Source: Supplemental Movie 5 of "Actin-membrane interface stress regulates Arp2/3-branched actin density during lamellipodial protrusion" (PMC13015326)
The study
The authors film cultured mouse fibroblasts carrying labelled Arp2/3 complex, which nucleates branched actin, and test how adhesion to the substrate, Rac signalling and mechanical conditions affect branched actin at the cell edge.

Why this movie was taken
It tests local activation of Rac in a cell on glass coated with poly-L-lysine, which holds cells by charge rather than through integrins. Endogenous Arpc2 was knocked out with 4HT and replaced by Arpc2-HaloTag. Left panel: Tiam1-DH/PH-TagRFPt-SspBmicro, the Rac-activating part of an optogenetic pair. Right panel: Arpc2-HaloTag with JF646 ligand, reporting Arp2/3 complex. The membrane partner, Venus-iLid-caax, is not shown. The yellow dashed oval, drawn on the first frame, marks where 405 nm light is given between frames; the exact start of stimulation is not known here. The printed clock, apparently min:s, runs from 00:00 to 13:16. Confocal imaging; no scale bar in the movie.

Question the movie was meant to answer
What happens to the Tiam1 probe, the Arp2/3 label and the cell edge, inside and outside the oval, when Rac is activated locally by light?

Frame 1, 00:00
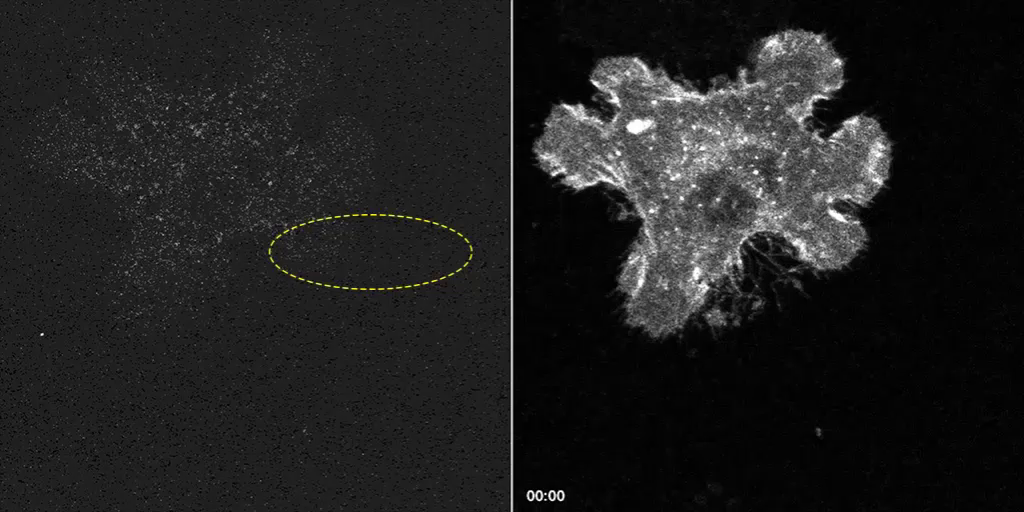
This fibroblast sits on poly-L-lysine, held mainly by charge, so integrins should contribute little of their usual adhesion, traction and signalling. Normally, GTP-loaded Rac activates the WAVE complex, which switches on Arp2/3 at the membrane; Arp2/3 then nucleates actin branches whose growth pushes the edge forward. Here, light should open the membrane-anchored iLid so that it captures SspB, bringing Tiam1's DH/PH exchange domain to Rac. The test is whether local Rac activation is enough to build branched actin and drive protrusion on this substrate.

The cell appears to be at baseline: the Tiam1 probe is faint and scattered through the cell, with no enrichment in the oval, as expected for unrecruited, cytosolic protein. The target covers one rounded lobe, part of the neighbouring concave edge, and bare substrate into which the cell could advance.

Arp2/3 is already unevenly distributed, with patchy bands along several lobes and concave margins, so the cell has some edge Arp2/3 before any visible probe recruitment. Thin fibres span the bay beside the targeted lobe, probably retraction fibres left by an edge that withdrew. Interior puncta may be endocytic or vesicle-associated Arp2/3, and the dim central area is probably the nucleus. One frame cannot show which edges are moving.

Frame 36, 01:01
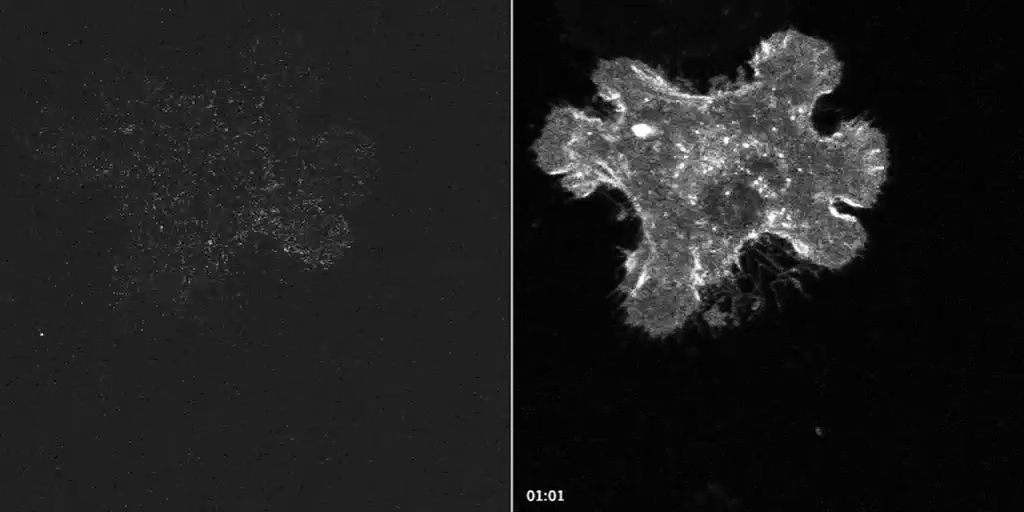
The light switch is now working: membrane iLid is capturing the Tiam1 exchange domain in the targeted lobe and along its neighbouring concave margin. Enrichment first appears between 00:13 and 00:17, so stimulation had begun by then; it is half complete within about 10 s and roughly threefold by 01:01. That speed fits iLid, whose recruitment and release half-times in other cells are about 5 and 20 s [PMC10393062]. The probe also extends inward of the oval, probably because lit iLid diffuses in the membrane before it relaxes, or because some light scatters. Elsewhere the probe stays faint.

Arp2/3 gives at most a weak first answer. Its band along the lit bay margin brightens by roughly a fifth around 00:40 to 00:50, then eases again, while bands on several untargeted lobes fade. With only about 13 s before light, this could be an ordinary fluctuation. The targeted lobe keeps its outline, with no clear advance onto bare substrate.

Recruited Tiam1 should load Rac with GTP, but neither panel measures Rac activity. The response may simply lag, or a step between Rac and Arp2/3 may be limiting when integrin engagement is low; under a minute of recruitment cannot separate these.

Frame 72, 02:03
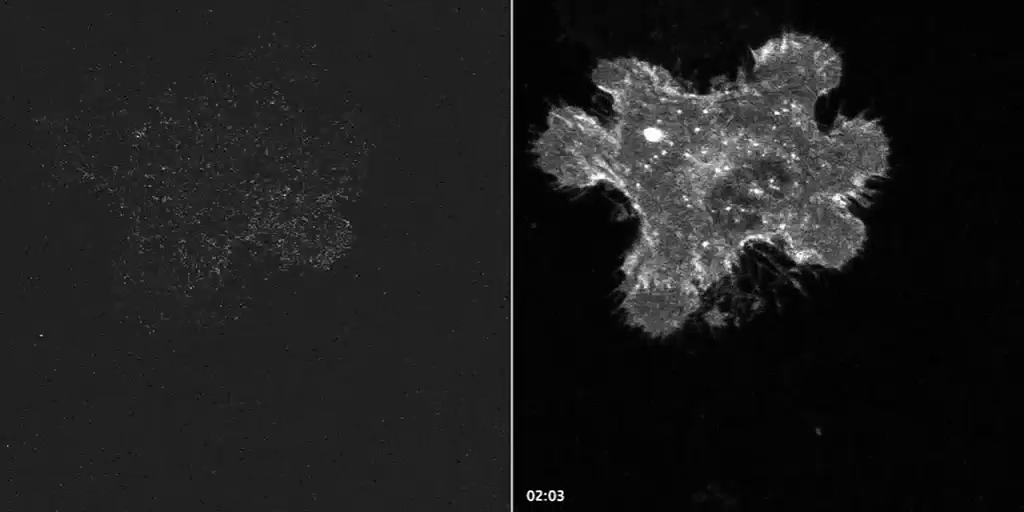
Rac-activator recruitment has levelled off, and two edges bordering the lit zone now fill in. The concave margin beside the targeted lobe advances between the spanning fibres from about 01:05, so the top of the bay's arch is largely occupied by 02:03 and its Arp2/3 band is thickening. Branched actin is probably pushing membrane along attached fibres. This is the first movement that could be Rac-driven, because the Tiam1 probe is enriched here, although the margin already carried Arp2/3 before recruitment.

The narrow cleft between the targeted lobe and its untargeted neighbour also changes, but only briefly. An open slit rimmed with Arp2/3 at 01:01, it closes within about 10 s into a bright Arp2/3 patch and stays mostly closed to about 01:45. By 02:03 the neighbour's edge has drawn back into dark slits and spikes. One wall belongs to the untargeted lobe, so ordinary edge activity could explain this.

The targeted lobe's convex edge still does not advance appreciably, so two minutes of recruitment have not produced a broad lamellipodium. Untargeted edges are equally busy: the distant cleft between two untargeted lobes narrows somewhat, while the lobe farthest from the target withdraws along one side.

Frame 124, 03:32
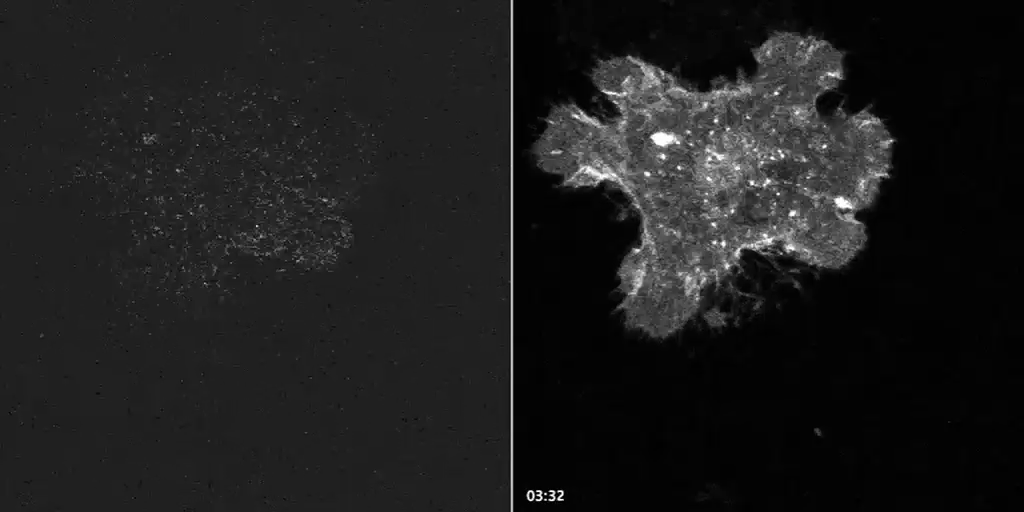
Branched actin along the concave margin beside the targeted lobe is at a peak, but the margin now gains little further ground. Its Arp2/3 band is thickest from about 02:10 to 02:35, stays bright to roughly 03:10 and thins by 03:32. The bay fills slightly more, mostly before 02:20, so the thick band is probably holding or consolidating the earlier advance between fibres. Because the Tiam1 probe remains enriched here, this is the best candidate so far for a Rac-driven response, although part of it may be spontaneous.

The lobe's convex edge, equally recruited, keeps its place and builds no lasting Arp2/3 band. Rac-activator recruitment therefore seems insufficient by itself; edge curvature, membrane tension or adhesion may limit the response.

The cleft beside this lobe closes again by about 02:57, as the neighbour's spiky edge moves back out. A compact Arp2/3 patch, perhaps a ruffle or fold, then sits on its wall while a small pocket opens beneath it by 03:32.

Unlit edges advance too. The distant cleft between two untargeted lobes narrows by about a fifth, with Arp2/3 along its walls, so the infilling of concave edges is not confined to the lit region.

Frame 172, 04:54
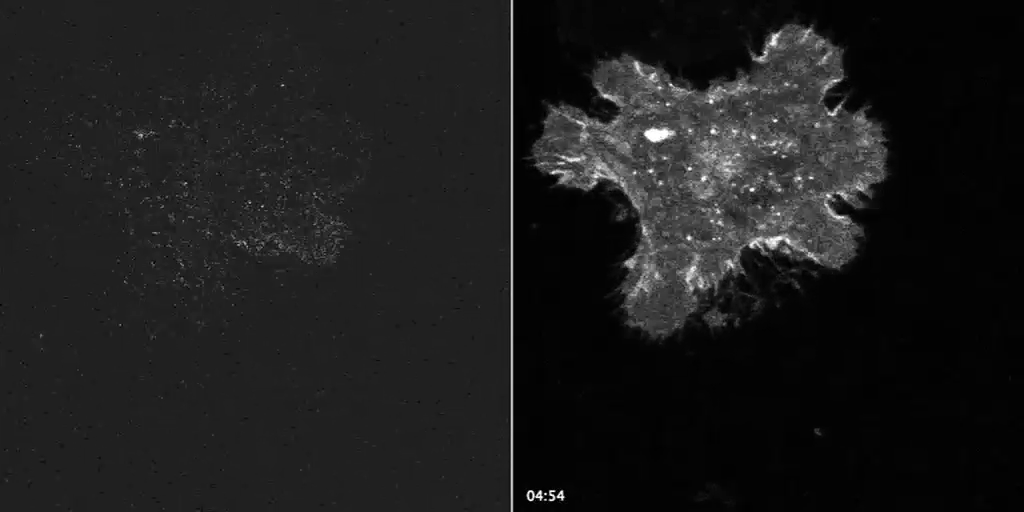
A lit edge is now withdrawing: although Rac-activator recruitment persists, the targeted lobe draws in on its side facing the cleft, losing about a fifth of that flank's distance from the lobe's centre by 04:54. The untargeted wall opposite pulls back as well, so the cleft deepens into an open slit, even though Arp2/3 still rims it. The compact patch on its wall is gone by about 03:45. Retraction probably outpaces actin assembly here, or the weakly anchored network slips rearward.

Along the lit concave margin the Arp2/3 band thins by about 03:40 and rebuilds, becoming thick again by 04:54 beside the lobe, with little further net advance. Branched networks are probably being assembled and dismantled in cycles. The opposite side of the bay, near the untargeted lower lobe, also gains Arp2/3 by 04:40 to 04:54 without clear net movement, so such bursts do not need visible recruited Tiam1, although active Rac could spread beyond the probe.

Elsewhere the cell gains ground without light: the distant cleft between two untargeted lobes shrinks by about 40%, and the lobe above it extends. Advance and retreat do not follow the probe.

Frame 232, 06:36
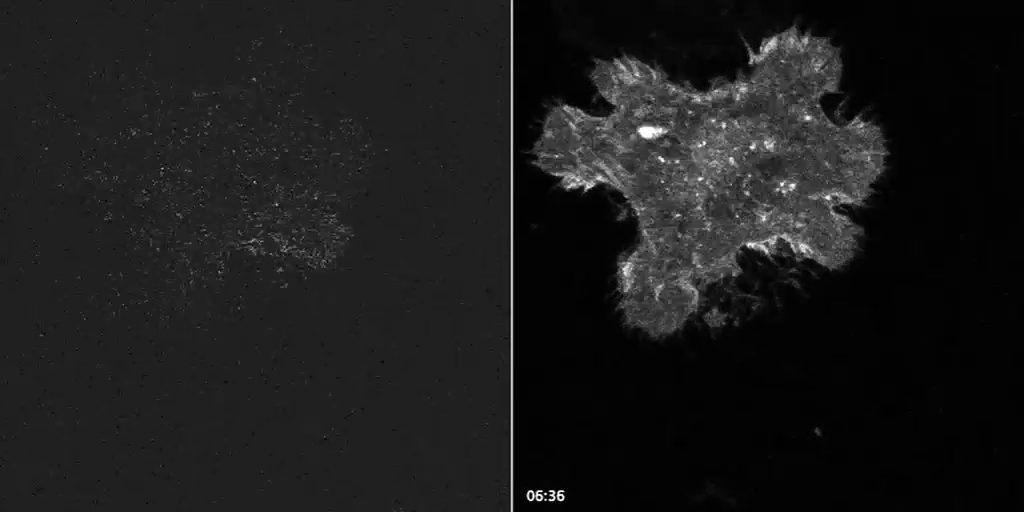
Tiam1 recruitment still does not produce a sustained protrusion. The probe stays enriched in the targeted lobe and its concave margin, yet the lobe's convex edge only holds the position it fell back to. The margin's Arp2/3 band brightens from 05:11, peaks around 05:25 and is thick again near 05:45. It then thins, and by 06:36 it is patchy, with a dim gap opening under it where thick Arp2/3 stood before. Assembly there is probably being overtaken by disassembly, rearward flow or membrane tension.

The cleft beside the targeted lobe is deep and fringed with spikes around 05:24, then narrows to a smaller slit by 06:36 without closing. One lit wall may help, but repeated narrowing and widening fits ordinary edge fluctuation.

Unlit regions are at least as active. The lower lobe's outer flank thickens with Arp2/3 from about 05:45 and advances, the largest gain of this interval, while its bay-side Arp2/3 patch breaks into shifting streaks. The distant cleft between two untargeted lobes widens by about half, leaving fibres across it, consistent with local retraction. Edge dynamics here therefore do not simply follow the probe.

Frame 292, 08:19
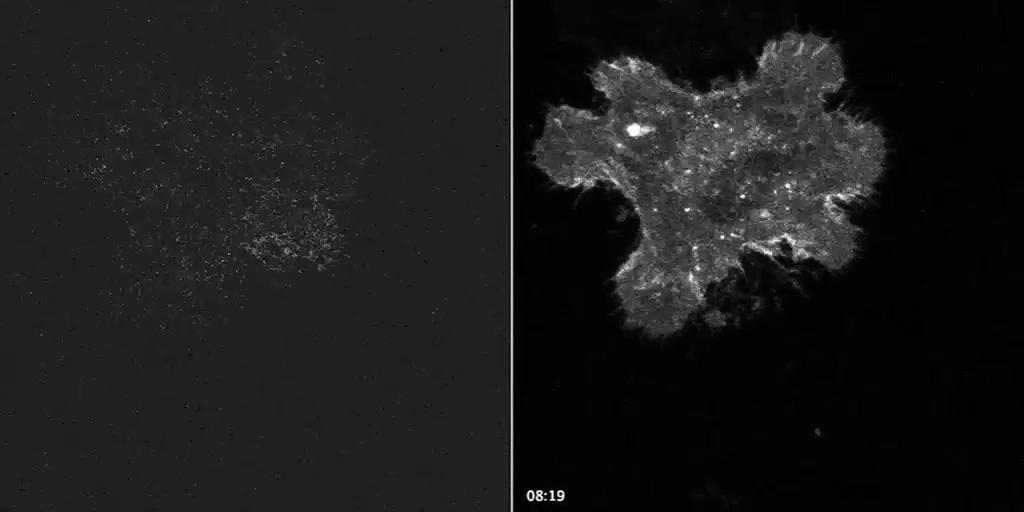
The lit concave margin first gives ground, then rebuilds, even though the Tiam1 probe remains enriched there. The gap under its Arp2/3 rim darkens into bare substrate from about 06:40, and the bay stays enlarged until about 07:20 while the band is at its weakest. The edge has probably retracted between strands that stayed attached. From about 07:30 Arp2/3 thickens again and membrane fills in from the sides, so by 08:19 only a small dark pocket remains inside a bright rim. Loss and renewal of branched actin thus roughly accompany retreat and advance here, while recruitment stays steady or rises. The lobe's convex edge remains in place.

The cleft beside this lobe reopens by 07:10, stays Arp2/3-rimmed and begins to narrow again by 08:19, reinforcing the view that its closures are reversible fluctuations.

Outside the enrichment, the lower lobe's bay side forms shifting Arp2/3 streaks, and the distant cleft between untargeted lobes widens a little until about 07:15, then shrinks by about a third. Meanwhile, streaks in the lobe farthest from the target fade. Local assembly and disassembly continue cell-wide, with no clear bias toward recruited Tiam1.

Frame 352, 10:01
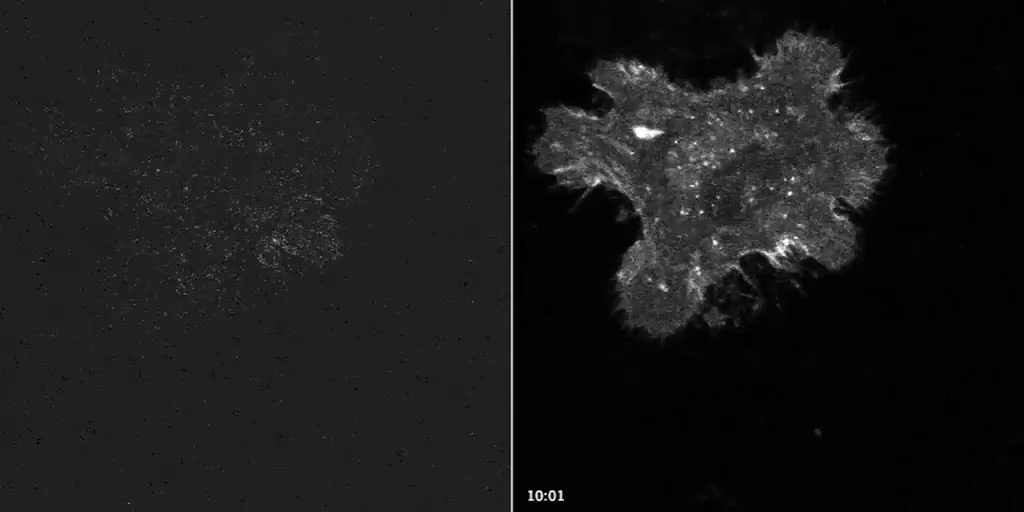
Branched actin beside the targeted lobe now makes the margin's largest advance so far. The pocket under the bay's rim fills from about 08:36 to 08:46 as Arp2/3 thickens there, staying thick to about 09:10, and the bay stays shallower afterwards than at any earlier time. The burst thins by 09:27 and concentrates from 09:44 into a bright patch where bay and lobe meet. The margin is left scalloped between fibres, suggesting that attached strands hold some points while membrane between them moves. This lit, concave edge is therefore gaining ground in steps, although no broad lamellipodium forms and the lobe's convex edge remains in place. The Tiam1 probe stays enriched but is about a fifth dimmer than at 08:19, possibly from bleaching.

The neighbouring cleft narrows again to a slit without fully closing, another partial reversal.

Unlit lobes keep remodelling. On the lobe farthest from the target, the Arp2/3 margin breaks up by 09:10, with long spikes outside and oblique streaks inside, and the edge withdraws slightly, probably leaving retraction fibres. The lower lobe's outer flank carries renewed Arp2/3 and bulges slightly by 10:01, and the distant cleft narrows further. Infilling is thus strongest, but not exclusive, beside recruited Tiam1.

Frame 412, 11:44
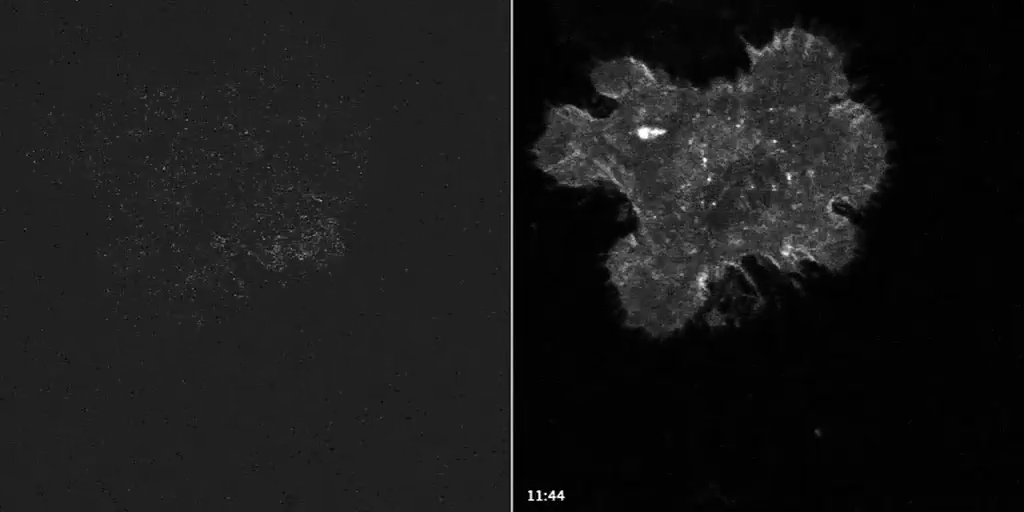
The cell's largest advances in this interval are in unlit lobes, further weakening the link between Tiam1 recruitment and protrusion. The distant cleft between two untargeted lobes is a dark slit at 10:53 and is sealed by about 11:06, with Arp2/3 bright along the join; a smaller slit reopens outside it at 11:26 to 11:37 and shrinks by 11:44. The lobe above it bulges outward. Branched actin there probably pushes the facing membranes together. The lower lobe's outer flank also advances strongly behind Arp2/3 patches and streaks, mostly after 10:50.

In the lit region, the Tiam1 probe remains enriched and the concave margin gains a smaller amount. The Arp2/3 patch where bay and lobe meet weakens around 10:36, recovers by 10:53 to 11:10 as the bay fills further between its persistent fibres, and is small by 11:44. The lobe's convex edge stays put, and its neighbouring cleft reopens from 10:53 into an Arp2/3-rimmed pocket. Arp2/3 assembly therefore occurs here and can move a concave edge modestly, but something downstream of recruitment, perhaps poor coupling to the substrate, may limit broader protrusion.

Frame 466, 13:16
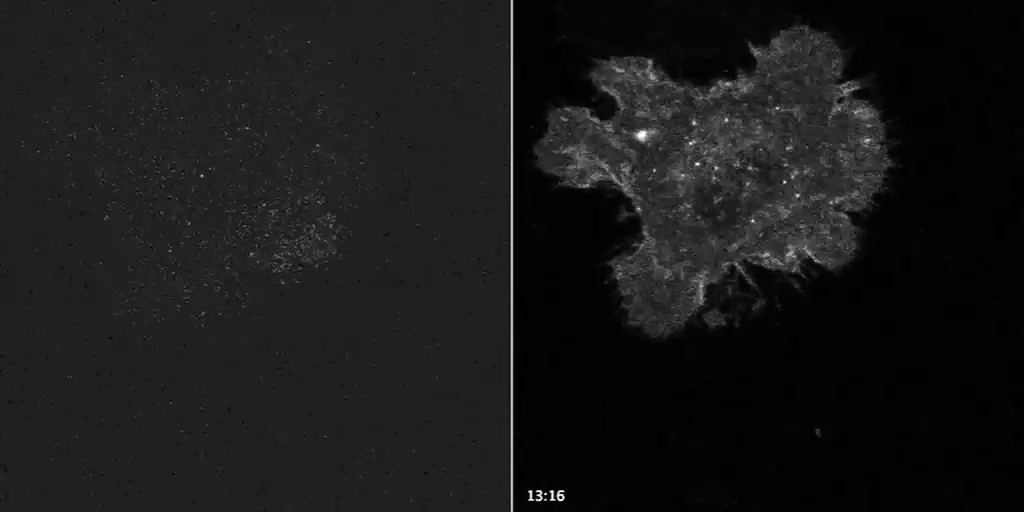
Tiam1 recruitment lasts to the end of the movie without driving a broad lamellipodium. The probe is still enriched in the targeted lobe and its concave margin, yet the lobe's convex edge has barely moved in this interval. Where bay and lobe meet, Arp2/3 keeps assembling in pulses: the patch is compact at 12:28, strong again at 12:59 and spread along a scalloped, fibre-spanned margin by 13:16. The bay fills a little further with these pulses, so here bursts still add lasting ground. The neighbouring cleft narrows from 12:28 to a small notch, yet another reversible change.

Unlit edges behave unevenly. The lower lobe's outer flank, which had pushed out, gives back much of that gain, while its bay side loses its patch, regains a band by 12:46 and ends with a thin rim. The distant cleft between untargeted lobes carries Arp2/3 at 12:15 and stays mostly filled; only a small slit crossed by a strand opens at its outer end after about 13:02.

Branched actin can therefore form on this substrate, but lit and unlit edges alike turn little of it into lasting protrusion. Weak integrin engagement could limit Rac-to-Arp2/3 signalling or let the network slip rearward; without a Rac readout in this cell, these cannot be distinguished.

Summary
Recruited Tiam1 should load Rac with GTP, and Rac then uses WAVE to switch on Arp2/3, whose branched actin can push the membrane. On poly-L-lysine, charge should hold the cell with little integrin engagement. At 00:00 the Tiam1 probe is scattered, while Arp2/3 already lines several edges. Between 00:13 and 00:17 the probe begins to gather in the targeted lobe and adjoining bay margin; it rises about threefold by 01:01 and stays enriched to 13:16.

Arp2/3 pulses along that margin, notably around 02:10–02:35, 05:25, 08:36–09:10 and 12:59. The bay fills in steps (about 01:05–02:20, 07:30–08:46 and after 10:45), with a setback near 06:40–07:20, and ends clearly shallower. The targeted lobe's convex edge never advances; its cleft-facing side draws in between about 03:30 and 05:00 and does not recover. The neighbouring cleft repeatedly narrows and reopens. Untargeted edges also remodel: the distant cleft is almost filled by 11:06 and mostly stays so, and the lower lobe's outer flank swings out by 11:44, then gives back much of its gain.

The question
Recruitment is clear, extending somewhat inward of the oval. The Arp2/3 and edge responses are weak and local. Relative to the cell interior, Arp2/3 along the lit bay margin rises about 20% above its first 13 s for much of the movie, while most other edges stay flat or fall. Along the lit convex edge there is no lasting rise, and that edge ends slightly behind its start. The bay gains ground, but the unlit distant cleft gains somewhat more, so light cannot be firmly credited. The paper's companion movies sharpen this. On fibronectin (Movie 6), the same activation raised edge Arp2/3 within about 20 s and nearly doubled the cell area inside the oval by about 03:20, as ruffled protrusion. However, another poly-L-lysine cell (Movie 15) roughly doubled its Arp2/3 in the lit zone and grew slowly into it. Low integrin engagement may therefore weaken the response rather than abolish it; these are single cells of different shape, and Rac activity was not measured.

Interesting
1. Concave edges gain more ground than convex ones: the lit bay and unlit distant cleft both shrink strongly from 00:00 to 13:16, while the lit lobe recedes a little. Curvature, tension or attached fibres could favour bridging. Moderate confidence; the left-hand cleft persists. Test with micropatterned poly-L-lysine of defined curvature, with and without light.

2. Arp2/3 comes in pulses beside the lobe while the Tiam1 probe stays enriched, and the bay even reopens near 07:00, suggesting limits downstream of recruitment, such as Rac inactivation, WAVE cycling or network slippage. Confident of the pulses, unsure of the cause. Test with a spectrally compatible Rac biosensor, WAVE imaging and actin speckle tracking, comparing fibronectin.

3. The Arp2/3 label dims cell-wide, by about 45% in the interior, which is probably mostly bleaching: interior puncta remain as numerous once normalised, and unlit edges lose only about 8% relative to the interior. That small remainder could be real loss of edge branched actin or competition from the lit margin. Low confidence. Test with unlit, probe-free and bleaching controls.

